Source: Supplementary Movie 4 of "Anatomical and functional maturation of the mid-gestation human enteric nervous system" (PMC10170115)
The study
The authors examine the structure of the enteric nervous system in human fetal intestine from the second trimester, and film pieces of intestine kept alive outside the body to study how they move at different ages.

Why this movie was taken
It is one of a set of recordings of jejunum at different ages. It shows a 30 mm segment of jejunum at 22 postconceptional weeks, with proximal to the left and distal to the right. The tissue is pinned at its mesenteric border in an organ bath of circulating, gassed Krebs solution at 37 °C and filmed from above with a monochrome camera. There is no label or stain; grey levels are only the appearance of the tissue. The caption mentions no drug. The recording lasts 10 min (3.75 frames/s), played at 20x speed. No clock or scale bar is printed.

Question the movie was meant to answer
Does the intestinal segment change diameter over time, and if so, where, how often, and in which direction, if any, do the changes travel?

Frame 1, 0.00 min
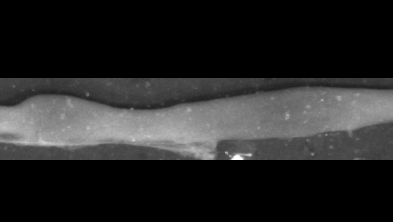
This jejunum is a living muscular tube: an inner circular muscle layer narrows the lumen, an outer longitudinal layer shortens the gut, and the myenteric plexus lies between them. In mature intestine, interstitial cells of Cajal pace slow electrical waves through the coupled muscle, while enteric neurons excite or inhibit it, so that contractions can propagate, mix the contents or be suppressed. At 22 postconceptional weeks neurons, muscle and Cajal cells are all present, but how far neural circuits already command the muscle is uncertain. Cut off from brain and spinal cord and bathed in warm, oxygenated Krebs, the segment can move only by its own machinery, so any travelling change in diameter must arise within the gut wall.

At the start the tube is not uniform. A rounded, wider stretch near the proximal end gives way to a narrower, paler stretch, then the gut widens again across the distal half and tapers toward its distal end. The mesenteric border is tethered, so narrowing should show mostly as the free border drawing inward. The pale narrow stretch probably holds contracted circular muscle, whose thickened wall would scatter more light, but resting shape, uneven luminal contents or pinning could look the same. One frame cannot reveal movement or direction.

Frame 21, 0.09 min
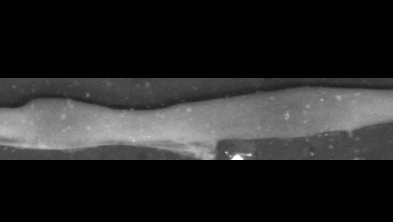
The proximal gut makes a quick, local movement here, but it bends or is pulled rather than constricting. For the first five seconds or so the segment is almost still. Then, within about a second, the free border of the rounded proximal stretch shifts toward the mesentery and the mesenteric border moves the same way by a similar amount, so the diameter hardly changes. The pale narrow stretch shifts only slightly and the distal half stays put, which argues against a jolt to the whole bath.

Probably muscle near or beyond the proximal end of the view shortened, perhaps in the longitudinal layer, and tugged the neighbouring tube, though local bath flow could also push it. Nothing yet travels along the gut. My earlier expectation that narrowing would show at the free border needs correcting: the mesenteric border can move too, so only the distance between the borders reports circular muscle contraction.

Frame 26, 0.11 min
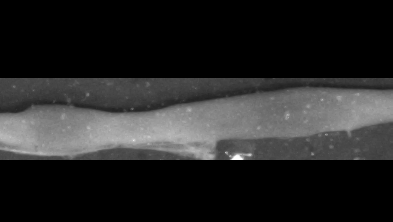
The proximal gut is still being dragged toward its mesentery, and the motion remains mostly displacement. Over about a second both borders of the rounded stretch move together by a similar distance, leaving its diameter essentially unchanged, while the pale stretch follows by less and the distal half holds still. A dark mark on the gut surface moves farther than the borders do, so the tube may also be rolling about its long axis.

One detail hints at circular muscle. The extreme proximal gut is narrower and paler than its neighbour, and the shoulder where it meets the rounded stretch has sharpened and perhaps moved slightly distally. This could be the leading edge of a constriction entering from beyond the view, pushing contents ahead of it. But that end has narrowed barely or not at all in this interval, and bending or rolling could sharpen the shoulder too. Longitudinal shortening outside the view remains a possible cause of the pull. Propagation is not yet shown.

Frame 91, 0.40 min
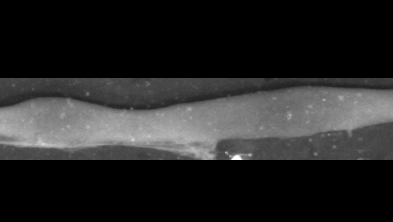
The proximal gut recoils from its tug, and the contraction at its extreme end relaxes. The gut was closest to the mesentery about two seconds in, swung back mostly within the next few seconds, then crept and held nearly still. Both borders of the rounded stretch returned together, so its own diameter scarcely changed. The dark surface mark travelled farther than the borders again, now in reverse, and pale mesenteric tissue came into view, which strengthens the case that the tube rolls about its long axis. The distal half stayed put.

The sharp proximal shoulder smoothed out where it stood, rather than advancing. As it did so, the extreme proximal gut widened from about 2.8 to 3.1 mm, darkened, and partly closed the gap separating it from its mesenteric band. The shoulder was therefore probably the edge of a ring of contracted circular muscle that relaxed here; rolling alone would not open that end of the tube. Just before 0.40 min the same end begins to narrow again. So far there is a brief pull and release and a local relaxation, with no travelling diameter change.

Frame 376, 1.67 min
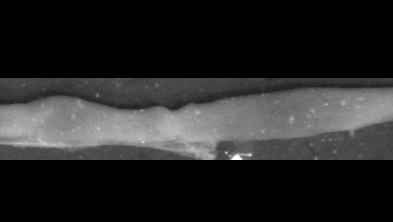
The gut now contracts rhythmically at two places. At the proximal end, circular muscle narrows again and pales in pulses about 8 s apart from 0.44 min to about 1.1 min; each pulse slides distally over the first 3 mm and fades there. The shoulder steepens and shifts distally, and the narrow gut behind it pulls away from its mesenteric band. The rounded stretch beyond does not narrow in turn, so these waves die at its edge.

In the mid-gut, a shallow dent appears near 16 mm at about 0.94 min and relaxes within several seconds. At 1.30 min a much stronger ring forms near 15 mm, deepening in about two seconds. The free border notches inward, the wall pales across its width, and a small gap opens at the mesenteric margin beneath it, so circular muscle is narrowing the tube rather than bending it. This ring broadens slightly distally. By 1.39 min a second notch opens about 2 mm proximal to it while the first is still present, and the second becomes the deeper one by 1.42. The site therefore jumps proximally by recruiting new muscle, not by being dragged. It weakens and then deepens again by 1.67 min. Muscle, Cajal cells or neurons could set this rhythm; these frames cannot say which.

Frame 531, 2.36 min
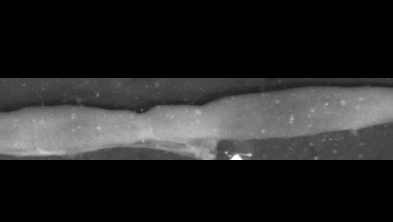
The constriction site moves proximally again, while each of its pulses spreads distally. By 1.90 min the notch near 13 mm has largely filled out at the border, and a new one with a pale band sits about 2 mm proximal, near 11 mm (taking the field as about 30 mm), persisting through 2.36 min. The wall between 13 and 16 mm stays pale and flattened, ending in a shallow inward step, so new circular muscle has joined a stretch that is still contracted; the old ring was not simply carried along.

Both sites wax and wane rather than holding steady. The pale band near 11 mm brightens roughly every 8 s, the one near 13 mm every 8–10 s, and within the 13–16 mm stretch the paling reaches the distal side a few seconds later. A local oscillator in the muscle or Cajal cells, with excitation spreading through coupled muscle, would explain this, although neurons are not excluded. Starting points shift proximally while individual pulses run distally, so neither movement alone gives the direction. The distal half keeps its diameter.

The proximal gut, steady until about 2.01 min, is then pulled toward its mesentery, partly recoils, and is pulled again. Both borders move together with little narrowing, so the earlier tug recurs, probably through shortening muscle nearby or outside the view.

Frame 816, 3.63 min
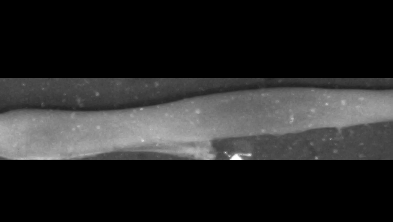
The mid-gut's circular muscle relaxes. The proximal notch is already shallow by 2.57 min and gone by about 3.2, while the distal step near 16 mm outlasts it, tightening briefly once more near 2.74 min before smoothing away. At that step the free border swings outward with the mesenteric border nearly fixed, so the tube truly widens, and the pale wall there darkens as it probably thins and refills. No constriction is seen leaving the site.

Meanwhile the distal end narrows modestly, the widest point shifts proximally, and a tag on the mesenteric border slides about 1 mm proximally. Weak distal contraction may be returning contents to the relaxing mid-gut, with longitudinal shortening or elastic recoil moving the wall.

The proximal gut is pulled toward its mesentery and released repeatedly, about every 10–20 s, by roughly 0.1–0.4 mm, with both borders moving together. Such repetition suits rhythmic shortening of nearby muscle, probably longitudinal, better than a single disturbance, though bath flow is not excluded. By 3.63 min a small shoulder with paler tissue re-forms at the proximal end, perhaps another contraction entering view.

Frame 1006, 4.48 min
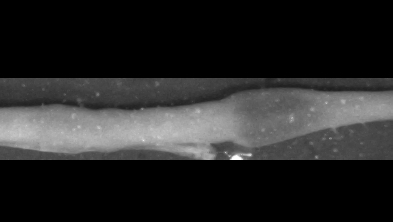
A contraction now travels distally from the proximal end and squeezes contents into a distended mid-gut pocket, the strongest diameter change so far. From about 3.65 min the proximal end narrows, pales and separates from its mesenteric band. The leading edge of this narrowing then moves distally in steps: near 3 mm at 3.84 min, 9 mm at 4.00, 15 mm at 4.23 and 18 mm by 4.48. Behind it, small indentations start again and again and each runs distally, so the proximal half becomes pale and contracted along its length.

The steps explain the sudden front in the mid-gut. The edge does not glide; a new indentation carries it several millimetres farther, it partly slackens, and another follows. It is therefore one contraction complex built from many short waves, in which circular muscle is recruited progressively farther along, probably through coupled muscle and Cajal cells, with neurons perhaps deciding how far activity may spread.

The wall ahead balloons toward the mesentery and darkens, probably stretched thin by displaced contents, while modest distal narrowing helps trap them. Passive filling suffices, though inhibitory neurons could also be relaxing this stretch.

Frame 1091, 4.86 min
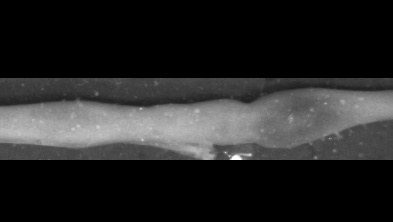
The contracted proximal gut keeps pushing the distended pocket distally through a train of short travelling constrictions. A waist pinches both borders about 8 mm from the proximal end by 4.54 min, so circular muscle is truly narrowing there. It then runs distally at about 0.4 mm/s while a new waist forms near its starting point, around 4.67 min, and runs the same way. Similar indentations follow between 11 and 16 mm, mostly 6–11 s apart. A waist that merely oscillated would slide back proximally, but each one moves only distally before fading. This is the behaviour expected of rhythmic excitation by Cajal cells or the muscle itself, although the movie does not report which.

Meanwhile the pocket's proximal edge moves distally about 1.5 mm in uneven steps, because successive indentations reach it, push it forward and weaken. It ends in a sharp notch. The pocket's mesenteric bulge shifts the same way and the neck beyond it widens, as expected if displaced contents fill it. The edge of the complex thus advances much more slowly than the small waves that build it, and the far distal end still holds the contents back.

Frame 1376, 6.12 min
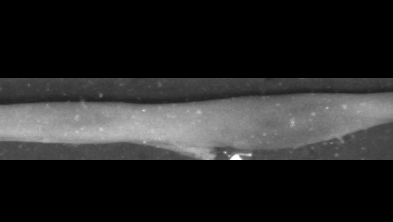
The contraction front now fades as it travels, and the trapped contents apparently pass back through it. Between 4.86 and 5.28 min the notch at the pocket's proximal edge moves about 3 mm distally, re-forming farther along two or three times and growing shallower. A tissue tag on the mesenteric border shifts only a few tenths of a millimetre, so the contraction moves along the wall rather than being carried by it. Behind it the mid-gut truly widens and darkens as the pocket narrows, suggesting that circular muscle relaxed there and the leaky ring let contents flow back. By 5.49 min the notch is gone and pocket and mid-gut form one broad chamber.

Weak constrictions go on starting near 10 mm and drifting a few millimetres distally until about 5.75 min, then flatten. The rounded proximal stretch slims slightly, perhaps draining into the chamber. The distal half meanwhile rocks gently toward and away from its mesentery about six times a minute, so the segment is not motionless once its squeezes fade.

The distal neck barely widens lastingly, so much of the distal transport was probably temporary: the contractions travel distally, but this activity may mix more than it propels.

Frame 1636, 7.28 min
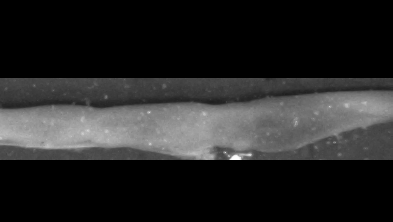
The segment makes no strong squeeze for about a minute, then becomes active in several places in quick succession. Until about 7.1 min the broad chamber keeps its shape, yet the tube keeps rocking about six times a minute by 0.1–0.2 mm, largely with both borders moving together, while the proximal gut slowly creeps toward its mesentery. Pacing, probably by muscle or Cajal cells, may therefore continue while the circular layer contracts too weakly to dent the wall, though bath flow could also rock it.

The new activity starts distally first. A shallow dent appears near 17–18 mm at about 7.16 min; by 7.22 the extreme proximal end has narrowed and another dent has formed near 6 mm, which runs distally to about 8 mm by 7.28–7.30. A third then deepens near 16 mm, truly narrowing the tube. These sites start separately, so the mid-gut contraction did not arrive from the proximal end. Distal to the mid-gut dent, the wall bulges toward the mesentery and darkens, so contents are probably being displaced into it again.

Mid-gut constrictions became strong near 1.3, 4.3 and now 7.2 min, tentatively suggesting episodes about 3 min apart. Cajal cells, muscle or neurons could set this slower rhythm.

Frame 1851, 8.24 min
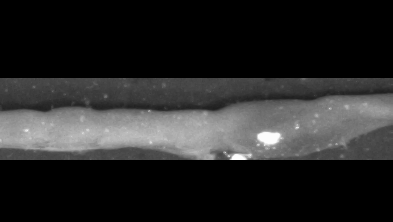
The segment now runs two trains of constrictions at once, and both travel distally. In the mid-gut, rings form repeatedly near 16 mm about 9 s apart, and each moves distally at 0.3–0.4 mm/s, narrowing both borders while the pocket ahead swells. One can be followed from about 16 mm at 7.57 min to nearly 24 mm by 7.93; the next reaches 24 mm by 8.1, where the wall dents once more at 8.24. The step on the distal free border is therefore the far end of this travelling contraction, not a separate event.

Behind it the gut refills and darkens by 7.76 min and forms a chamber between the two trains, so some contents probably slip back past the weakening ring.

The second train starts within the first few millimetres. Small rings follow one another about every 9 s, each running distally at about 0.4 mm/s, and the contracted, pale stretch behind them lengthens: its front lies near 10 mm at 7.4 min, 12 mm at 7.6–7.7, 14–15 mm at 7.9 and 16–17 mm by 8.24. This front therefore did travel there.

Rapid rings paced by muscle or Cajal cells, gathered into slower advancing complexes, would produce this pattern. The glaring patch is probably surface reflection, not tissue.

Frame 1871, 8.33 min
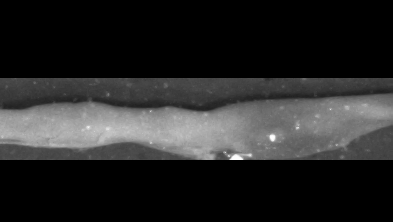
One constriction finishes its run and the next begins behind it. The mid-gut front moves from about 16.3 to 17–18 mm and fades by about 8.27 min, while a fresh dent forms near 15 mm. The gentler dent there is therefore a new ring, not the old front slipping back. At the same time the free-border step about 24 mm along, the end of the earlier distal train, sharpens and a faint crease crosses the wall beside it; by 8.33 min that step has smoothed out. Circular muscle may have contracted briefly at the pocket's distal edge, but buckling of a stretched wall could look the same.

Proximally, the uniformly contracted stretch becomes scalloped. The gut near 7 mm refills modestly and a waist near 10 mm truly narrows as its mesenteric border draws in. These dents appear almost together with the new one near 15 mm, as expected when successive rings follow at intervals and several occupy the gut at once. Refilled stretches between rings would shuffle contents, and the far distal gut barely widens.

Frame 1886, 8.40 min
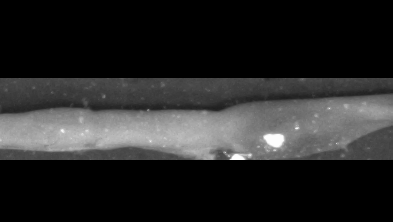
The new ring travels distally while the proximal contraction closes into one long squeeze. Within about four seconds the scallops merge. Near 7 mm the refilled gut narrows by roughly a tenth, mostly at the free border, while the waist near 10 mm widens slightly. The result is an almost evenly narrow tube from about 7 mm to the mid-gut. Circular muscle probably contracted in the filled stretches as it eased in the dents, which fits rings moving along a coupled sheet of muscle, each site taking its turn.

The mid-gut dent steepens and moves nearly 1 mm distally, from about 15.5 to 16.5 mm, at the slow pace of the earlier rings. The pocket ahead barely changes outline; the enlarging glare on it is reflection, not evidence of filling.

The extreme proximal gut also moves toward its mesentery with its diameter unchanged, another tug rather than a constriction.

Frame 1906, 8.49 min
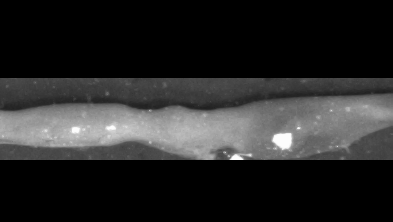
The long squeeze resolves into separate constrictions again as another pair of rings starts. The gut stays almost evenly narrow until 8.44 min while its mid-gut front creeps on about 0.6 mm distally. Then, in under two seconds, a waist returns near 11 mm, narrowing the tube by roughly a tenth as the mesenteric border draws in, and a gentle dent appears near 15 mm. The gut near 7 mm refills by a similar amount. The older front is not thrown back: it fades near 18 mm while the new dent forms about 3 mm behind it.

This nearly repeats the 8.33 min pattern about 9 s later, at nearly the same sites, and that interval matches the spacing of the rings seen over the previous minute. Rhythmic excitation by muscle or Cajal cells probably restarts each ring at a favoured point, from which it runs distally and dies out. The proximal waist has not yet moved, so its direction cannot be judged here. The proximal gut also springs back from its mesentery with little diameter change, while the distal pocket keeps its outline.

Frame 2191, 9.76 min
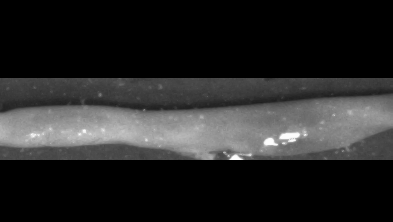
The segment's circular muscle winds down after the travelling squeezes. Rings still restart in the mid-gut about 9–10 s apart until about 9.0 min, each running distally from roughly 16–18 mm to 20 mm before fading, while dents near 7, 12 and 17 mm show at 8.69. They grow shallower with each turn, and the mid-gut front gives way to one gradual slope into the pocket, which pales and slims slightly, as expected if contents leak back through relaxed muscle. The distal neck does not widen lastingly, so this bout too may mix more than it propels.

Activity persists mainly near 9–14 mm. A pale notch stands near 11 mm at 9.12 min, and after the shoulder sharpens near 9 mm a small ring appears near 14 mm at 9.39 and is gone seconds later. From about 9.3 min the proximal gut instead rocks toward and away from its mesentery, about 7–10 s per swing, at nearly the interval of the rings. One pacing system could underlie both, though the movie does not report it.

The gut ends much as it began, rounded proximally and with a broad pale waist. That waist is therefore probably partly resting shape or sustained tone, rather than only the brief contraction I first favoured.

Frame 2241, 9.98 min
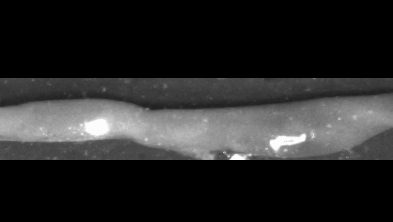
No further travelling squeeze appears here, and the gut instead rocks sideways while its muscle hardly changes its grip. The rounded proximal stretch swings away from its mesentery by 9.83 min, returns by 9.90, then swings farther by 9.98. Both borders move the same way, by about 0.3 and then 0.5 mm, so its diameter widens by only about 5%. The shoulder near 10 mm sharpens with each swing, but the pale gut just beyond keeps its width, so this is not new constriction. The distal chamber rocks too, by 0.2–0.3 mm and about a second later, while broadly keeping its shape.

Probably muscle nearby or outside the view, perhaps longitudinal, shortens and relaxes rhythmically, though bath flow is possible. The swings lie about 9 s apart and continue a series that began near 9.3 min, at nearly the spacing of the earlier rings. A shared pacemaker is therefore plausible, with circular muscle no longer excited strongly enough to close the tube, but matching rates alone cannot prove it.

Earlier, the constrictions came in bouts, with rings and their fronts mostly advancing distally before contents apparently leaked back.

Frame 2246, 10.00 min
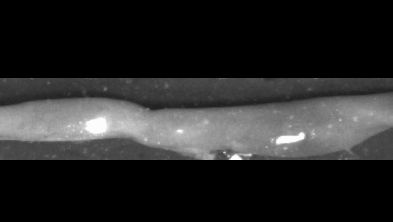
The segment finishes the recording in the middle of one more small rocking movement rather than a squeeze. Over about a second, the proximal gut completes its swing away from the mesentery, by at most 0.1 mm, with little change in diameter, and the shoulder near 10 mm stays in place. The distal wall moves the same way by slightly less than 0.1 mm, following the proximal gut as it did on the previous swing, and a tissue tag at its mesenteric border becomes exposed. Its outline scarcely changes, so the tube is probably lifting or rolling slightly rather than contracting its circular muscle; the changing glare reflects only a small tilt of the wall.

Debris beside the gut stays put, arguing against camera movement. Longitudinal muscle or passive recoil could move the tethered tube, and bath flow remains possible because both halves take part. No constriction forms or travels here.

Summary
This jejunum works as a leaky muscular tube whose circular muscle contracts in a fast rhythm grouped into slower bouts. Cut off from the body, it moves by its own muscle, Cajal cells and neurons, though this movie cannot separate them. At first the proximal gut was tugged and released, and a ring at its end relaxed, then pulsed about every 8 s. Mid-gut rings formed from 0.94 and strongly from 1.3 min, pulsed while their site jumped proximally, and relaxed by about 3.2. From 3.65 min a contraction complex advanced from the proximal end to about 22 mm by 5.3 min, built of small rings that each ran distally, and it ballooned a pocket ahead before fading; contents apparently flowed back. After a minute of rocking without strong squeezes, two trains of distally running rings, one starting proximally and one in the mid-gut, filled 7.2–8.3 min. Ever weaker rings restarted until about 9 min, and the recording ends in sideways rocking. Little lasting distal widening followed, so mixing may outweigh net propulsion.

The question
Largely answered. Diameter clearly changes: compare the even tube at 6.12 min with the narrow proximal half and distended pocket at 8.40. Where: rings occur from the proximal end to about 24 mm, most strongly between 7 and 20 mm, while the distal end changes little. How often: within bouts, individual rings recur roughly every 8–10 s, about 6–7 per minute; the bouts themselves became strong in the mid-gut near 1.3, 4.3 and 7.2 min, about 3 min apart, too few to call regular. Direction: in the second and third bouts the rings run distally at about 0.3–0.6 mm/s, one of them from 16 to nearly 24 mm in about 22 s. Their leading edge advances more slowly, about 22 mm in 1.6 min in the second bout and 8 mm in a minute in the third. The exception is the first bout, whose starting site jumped from about 15 to 13 to 11 mm, proximally, even as its pulses spread distally. No single ring crossed the whole segment, but the second bout's advancing complex covered most of it.

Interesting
First, a fast rhythm sits inside a slow one. Fast rings could be paced by muscle or Cajal cells, with neurons gathering them into bouts. In mouse intestine, myogenic contractions are clustered by the enteric nervous system, and blocking neurons abolishes the clusters but not the contractions [PMC7817771]; in late fetal mouse gut tetrodotoxin abolishes a slow alternation of contraction rate while rhythmic contractions continue [PMC11363105]. In this paper's companion films, a 21-week jejunum also shows pulsing dents within a slowly distally moving site, and a 21-week duodenum in tetrodotoxin still contracts rhythmically in many standing rings. That fits, but differs in region and age. Mapping this segment before and after tetrodotoxin, then Cajal-cell channel block, would test it: the first should remove the bouts and distal advance, the second the rings.

Second, rocking at about 6–7 swings per minute persists when no ring is visible. A shared pacemaker driving longitudinal muscle is plausible. The companion films rock at other rates, about 8 and 10 per minute, which makes one fixed bath disturbance less likely but does not exclude flow. Stopping the circulation, and relaxing the muscle with nicardipine, would decide.

Third, the pocket ballooned ahead of the fronts and its shape later returned. Passive filling and backflow past incompletely closed rings are sufficient; active inhibition ahead of the contraction is only a guess. Pressure recording while blocking nitric oxide synthesis and purinergic receptors could reveal neural relaxation, and luminal dye with an open or closed distal end would measure backflow and show whether closure strengthens with age.

